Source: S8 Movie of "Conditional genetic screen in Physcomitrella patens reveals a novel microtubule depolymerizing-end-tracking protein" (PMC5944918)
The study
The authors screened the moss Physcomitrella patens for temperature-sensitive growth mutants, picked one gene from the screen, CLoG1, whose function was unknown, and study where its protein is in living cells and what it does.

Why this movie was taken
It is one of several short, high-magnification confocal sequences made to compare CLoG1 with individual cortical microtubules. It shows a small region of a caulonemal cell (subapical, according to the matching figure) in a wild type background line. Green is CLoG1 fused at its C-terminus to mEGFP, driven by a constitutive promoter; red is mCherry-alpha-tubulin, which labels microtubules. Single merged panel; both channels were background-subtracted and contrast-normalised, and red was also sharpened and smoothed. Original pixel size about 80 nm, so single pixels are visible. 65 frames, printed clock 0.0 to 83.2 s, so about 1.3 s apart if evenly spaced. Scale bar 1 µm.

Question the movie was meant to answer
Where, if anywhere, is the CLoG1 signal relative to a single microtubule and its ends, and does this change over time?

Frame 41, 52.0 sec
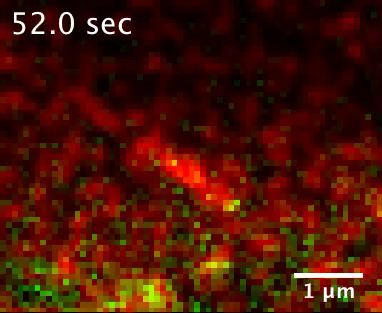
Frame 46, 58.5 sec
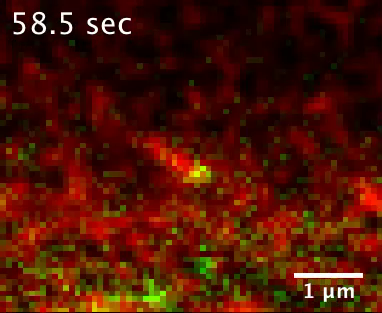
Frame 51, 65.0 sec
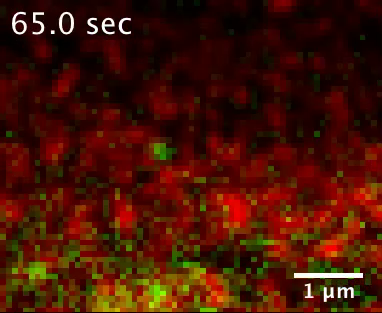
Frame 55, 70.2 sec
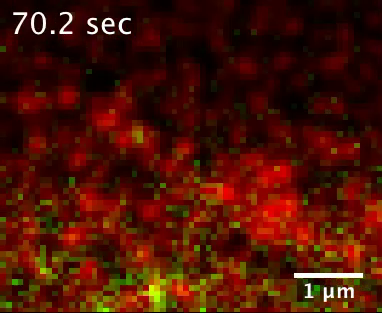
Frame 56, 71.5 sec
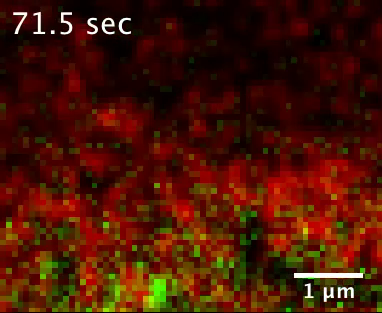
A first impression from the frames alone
CLoG1 stays with a depolymerising microtubule end, although no lasting cap formed while that end grew. Seen: from 49.4 s a compact CLoG1 spot sits at or just inside the retreating end and moves back along the filament axis for about 20 s. The main CLoG1 cluster on the neighbouring band hardly moves, so drift does not explain it. During growth (19.5 to 36.4 s) the same end held no persistent spot. Established: most well-known plant end-trackers, such as EB1, mark growing plus ends, so staying with a shrinking end is unusual. Inference: CLoG1 recognises something specific to a disassembling tip, such as peeling protofilaments or GDP lattice, or diffuses on the lattice and is pushed along by the receding end. This is one clear event with inferred polarity and a constitutively expressed fusion.

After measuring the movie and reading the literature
CLoG1 follows a shrinking microtubule end, not growing
A spot of the moss protein CLoG1 rides back on one microtubule's end as it shortens, having formed no clear spot there while the same end grew; this is the source paper's own headline result.

What cannot be tested here comes first: why CLoG1 follows shrinking ends, which end this is, and whether native levels do the same. These movies contain no EB1 marker, endogenous tag, unrelated lattice binder or purified protein.

What is seen is clear. One cortical microtubule grows toward a neighbouring bundle at about 3.4 µm/min, pauses, and shrinks at about 5.8 µm/min. A green spot returns with that end over 1.9 µm at 5.5-5.7 µm/min, by kymograph and by independent tracking. Green at the end is 6.9±2.7 during growth, 19.8±4.7 in the pause and 30.4±4.0 in shrinkage, with lattice steady near 15-16. Parallel axes show no such path (16 or less against 62). Drift, duplicated frames and saturation do not explain it. The bright bundle beside the growing end weakens the growth comparison, and the spot is visible from about frame 35, earlier than stated.

A spot moving back with a shortening end is present in 4 of 4 further close-up movies opened (S4, S5, S6, S9), at 1.9-8.4 µm/min, one hand-chosen spot per movie. Only S9 among them shows growth. There the growing end carries 2.3±2.0 against lattice 36.7±2.0, as expected. But its shrinking end, 23.3±7.6, is not significantly above lattice, 15.5±4.1. An automated path search with controls failed in all four of these movies, dominated by static puncta, so the repeats rest on stills and single-spot tracks. So end-tracking during shortening is 5 of 5 selected movies; absence during growth is 2 of 2 ends; enrichment over lattice in shrinkage is quantified in 1 of 2.

The reader's mechanisms remain inference. Spot brightness rises and then falls, which decides nothing. Reconstituted NDC80 tracks shortening ends once multivalent, so recognition of peeling protofilaments need not be assumed.

None of it is new. The title names a depolymerizing-end tracker, and the Results say accumulation was never seen on growing microtubules, citing this movie. Fig 8B appears to show this very filament with its kymograph, and Fig 7 measures 46 ends in 3 cells, whose slow and fast classes bracket my speeds. Figs 5, 6, 9, S6 and S7 were also viewed; none changes this. The Discussion anticipates the caveats of overexpression and in vitro tests.

One unreported hint, loading during the pause, appears in S8 but not in S9 (-5.4±3.3 at the paused end), so I now give it little weight.

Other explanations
Drift or filament sliding in S8 (2%): band moves 0.1 µm; the near red end stays near 1.0 µm while the far end retreats.
Noise or chance puncta in S8 (1%): control axes 16 or less against 62. Not excluded by that test in the other movies.
Red bleed-through (1%): green is low at the bright growing end and persists as red fades.
Focus or band background hiding a growing-end spot (about 10%, growth half only): S9 agrees with no spot, but its growing end also lies where green background falls.
Overexpression exaggerating the enrichment: open; raised by the authors.
Mechanisms, given real tracking: tip or partner recognition versus sweeping of lattice-bound protein cannot be separated; I put them about even.

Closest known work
Nearest: PMC5944918, the source (opened). Same event, conclusion and figure. Left over: only end/lattice numbers and the paused-end signal in one movie, which S9 does not repeat.
PMC5940359 (passages opened): multivalent NDC80 tracks shortening microtubules in vitro, single complexes do not; same class of behaviour, different protein.
Not opened, listing only: PMC5288973 (Arabidopsis growing plus-end trackers), PMC10980340 (SPR2 at minus ends).

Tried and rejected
First kymograph axis was off the filament; redrawn.
Path search with parallel controls in S4, S5, S6 and S9: not discriminating. Best paths were slow or static puncta; S6 scored -4.4 on axis against 25.7 on a control; S5 controls beat the axis; one S4 control tied.
S9 growth/shrink table: red-edge fits jump during shrinkage (-7.1, CI -11.6 to -3.9 µm/min).
S9 first track start was misplaced and followed noise; discarded in favour of 'S9 a'.
Whole-frame red registration in a check gave up to 2 µm shifts in S5 and 1.1 in S9, not credible in noisy crops with moving filaments; no drift figure is claimed for those movies.
Sweeping test by spot intensity in S8: 1150, then 1720, then 1055 (Spearman 0.55, p=0.04 for the rise); inconclusive.

